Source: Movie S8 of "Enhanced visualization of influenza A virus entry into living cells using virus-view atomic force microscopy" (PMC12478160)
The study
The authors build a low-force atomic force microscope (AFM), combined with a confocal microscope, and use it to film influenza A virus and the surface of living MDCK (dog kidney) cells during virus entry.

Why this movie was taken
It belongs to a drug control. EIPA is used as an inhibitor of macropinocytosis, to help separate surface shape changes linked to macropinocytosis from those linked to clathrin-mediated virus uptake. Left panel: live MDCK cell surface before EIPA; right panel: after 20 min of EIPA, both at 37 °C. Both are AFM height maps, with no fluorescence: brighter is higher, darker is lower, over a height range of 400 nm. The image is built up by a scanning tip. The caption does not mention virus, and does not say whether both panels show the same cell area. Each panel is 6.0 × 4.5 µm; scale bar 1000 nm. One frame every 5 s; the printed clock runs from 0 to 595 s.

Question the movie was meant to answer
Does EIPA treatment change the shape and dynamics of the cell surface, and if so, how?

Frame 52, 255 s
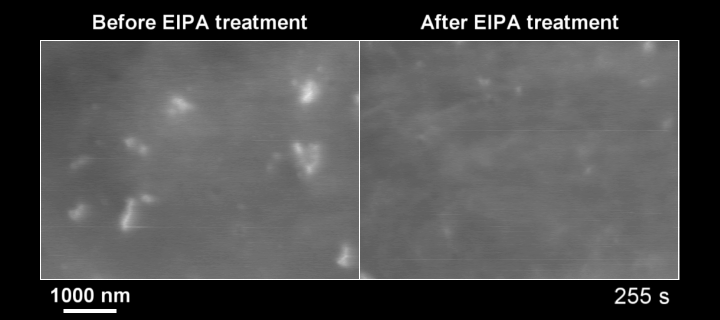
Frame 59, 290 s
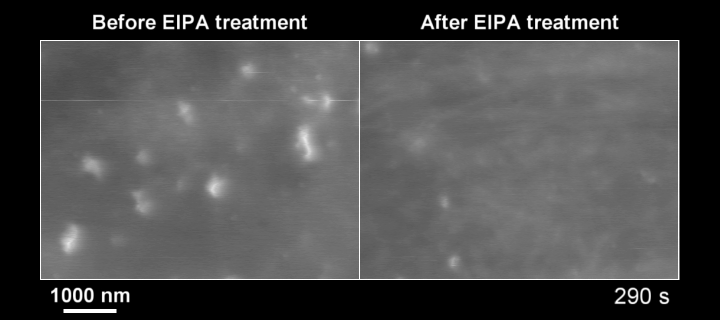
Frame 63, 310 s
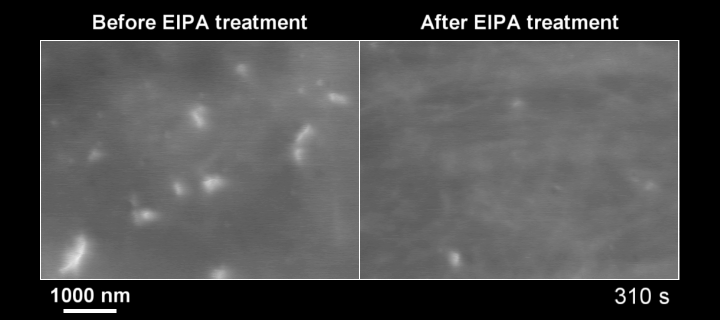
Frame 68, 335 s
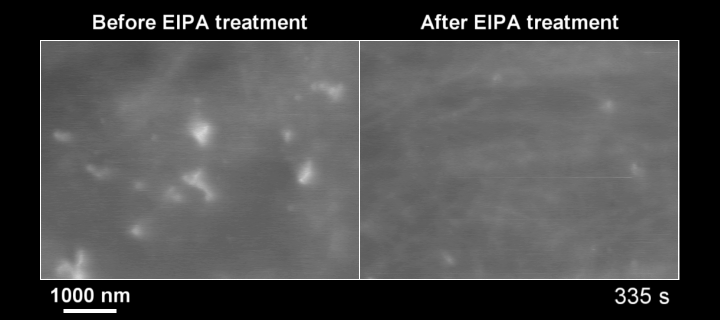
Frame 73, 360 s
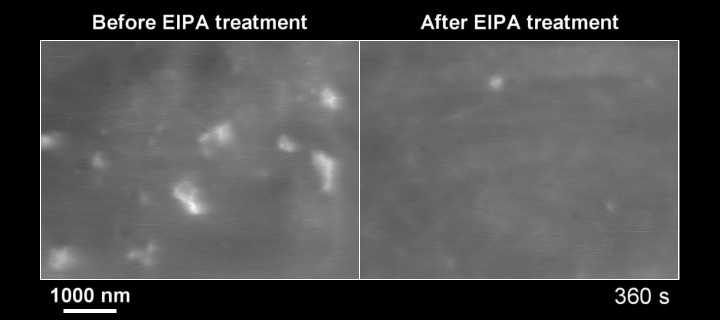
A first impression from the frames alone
Small bumps repeatedly rise from one edge of a dimple and cover it while EIPA is present. Seen: the order open dimple, one-sided rise, cover, flattening recurs at 255-270, 390-395, 495-505, 545-555 and 565-575 s, and per the summary nine of ten followed dimples gained a bump within 20 s, against about 20% at other times. Established: AFM in other cells shows clathrin pits closing under an asymmetric actin swelling. Inference: much of the surface activity left under the drug may be clathrin uptake continuing, not failed ruffling. That would make the panel an internal check of the drug's selectivity.

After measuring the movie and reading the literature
Pit-closing bumps continue after the anti-ruffling drug
In one drug-treated kidney-cell field whose surface ruffles had mostly gone, 10 of 14 clear membrane dimples gained a nearby bump within 20 seconds, usually off to one side, a shape sequence that matches known clathrin uptake although clathrin was not imaged.

What is not tested comes first. Movie S8 carries no fluorescence and shows one EIPA-treated field, so whether the dimples are clathrin pits, what raises the bumps, and whether other cells do the same cannot be decided here.

What is seen is solid for the clear cases. I detected dimples without looking at later frames, refused sites already beside a bump, and merged repeats. Within 20 s, 10 of 14 clear dimples gained a bump, 12 of 14 within 40 s. Other sites in the same frames did so 3.2% of the time and the same place at other times 3.7%. In reverse, 0 of 14 had a bump in the preceding 20 s. This time order argues against ringing of the tip beside tall objects. The gallery shows crescents at one edge, then cover, then flattening, with smoothed heights of 26-65 nm and 10-30 s durations; one of 11 measured tracks was nearly central. The rate depends on clarity: 11 of 22 and 12 of 38 at looser cuts.

Looking back from bumps, 31 of 51 isolated new ones followed a dimple, while 4 of 38 endings were succeeded by one. Twenty of 51 had none detected, so other activity remains.

Without EIPA, the left panel gives 8 of 9, but 3 of 9 in reverse. Movies S4, S5 and S7 are enriched forward, S4 and S7 also somewhat backward; S1, at 27 C and 10 s, is not enriched at the strict cut.

The likely cause is inferred. The source paper shows this sequence over clathrin-EGFP in MDCK cells (Fig. S9) and plots 10 virus-free events with pits open about 50 s and a bulge peaking at pit loss (Fig. S12). In COS-7 cells, such capping depends on actin and Arp2/3. I put clathrin-pit closing at 0.83 for most clear dimples; caveolae or small macropinocytic cups remain possible.

The finding is expected. The authors already report one-sided closing without drug and unchanged bulges in virus uptake under EIPA, and transferrin uptake in HeLa cells was unaffected by EIPA. What remains is a counted example within the panel used to show a quiet surface. It suggests that the process is not abolished in this field; it does not show an unchanged rate, nor establish drug selectivity.

A shared closing side in both panels (10/11, 8/9) is absent in four other movies. A common tip or scan axis may explain it.

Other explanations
1. Tip or feedback artefact: against, dimples precede any nearby bump, backward 0 of 14, same place at other times 3.7%. About 0.03. 
2. Noise plus random bumps: against, 10/14 vs 3.2%; for shallow detections noise is likely. About 0.01 for the clear ones. 
3. Caveolar or other clathrin-independent pits, or small residual macropinocytic cups: not tested, no fluorescence. Size and time course match Figs S9 and S12 but are not specific. About 0.13. 
4. Instrumental contribution to which side the bump appears: bumps lie below the dimple in 10/11 after and 8/9 before EIPA; not excluded, but would not create the time order.

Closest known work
Nearest: PMC12478160 (source, opened), same cells and method, with clathrin: virus-free one-sided pit closing, and virus-uptake bulges unchanged under EIPA. Left as new: only the followed and counted dimple-to-bump sequence in the EIPA panel, without a clathrin marker. 
PMC5953504 (opened): HS-AFM plus clathrin in COS-7, capping in 54.9% of events, cut to 3% by CK666 and 0.4% by cytochalasin B. Differs: other cell; no EIPA passage found. 
PMC10393992 (opened): asymmetric closing about 70% of events, CIP4-dependent. Differs: no EIPA passage found. 
PMC3068995 (opened): transferrin uptake and dynamin-dependent influenza entry unaffected by EIPA. Same conclusion about pathway separation; no pit shapes. 
PMC13200699 (abstract only): asymmetric branched actin at apical clathrin pits.

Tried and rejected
Difference-of-Gaussians dimple detection: dropped, rings beside bright bumps mimic dimples. Single-frame cut at 3 grey levels: 4% vs 2.8% with equal backward excess, mostly noise. Comparison of pit rates before and after EIPA: 9 vs 14-15 strict dimples, not used because bumps cover about 4.6% of the before area and 0.6% after and hide dimples. First directional script returned nothing, rerun in checks. Undeduplicated 11/15 replaced by 10/14 distinct pits. Common closing side: kept only as a weak lead.

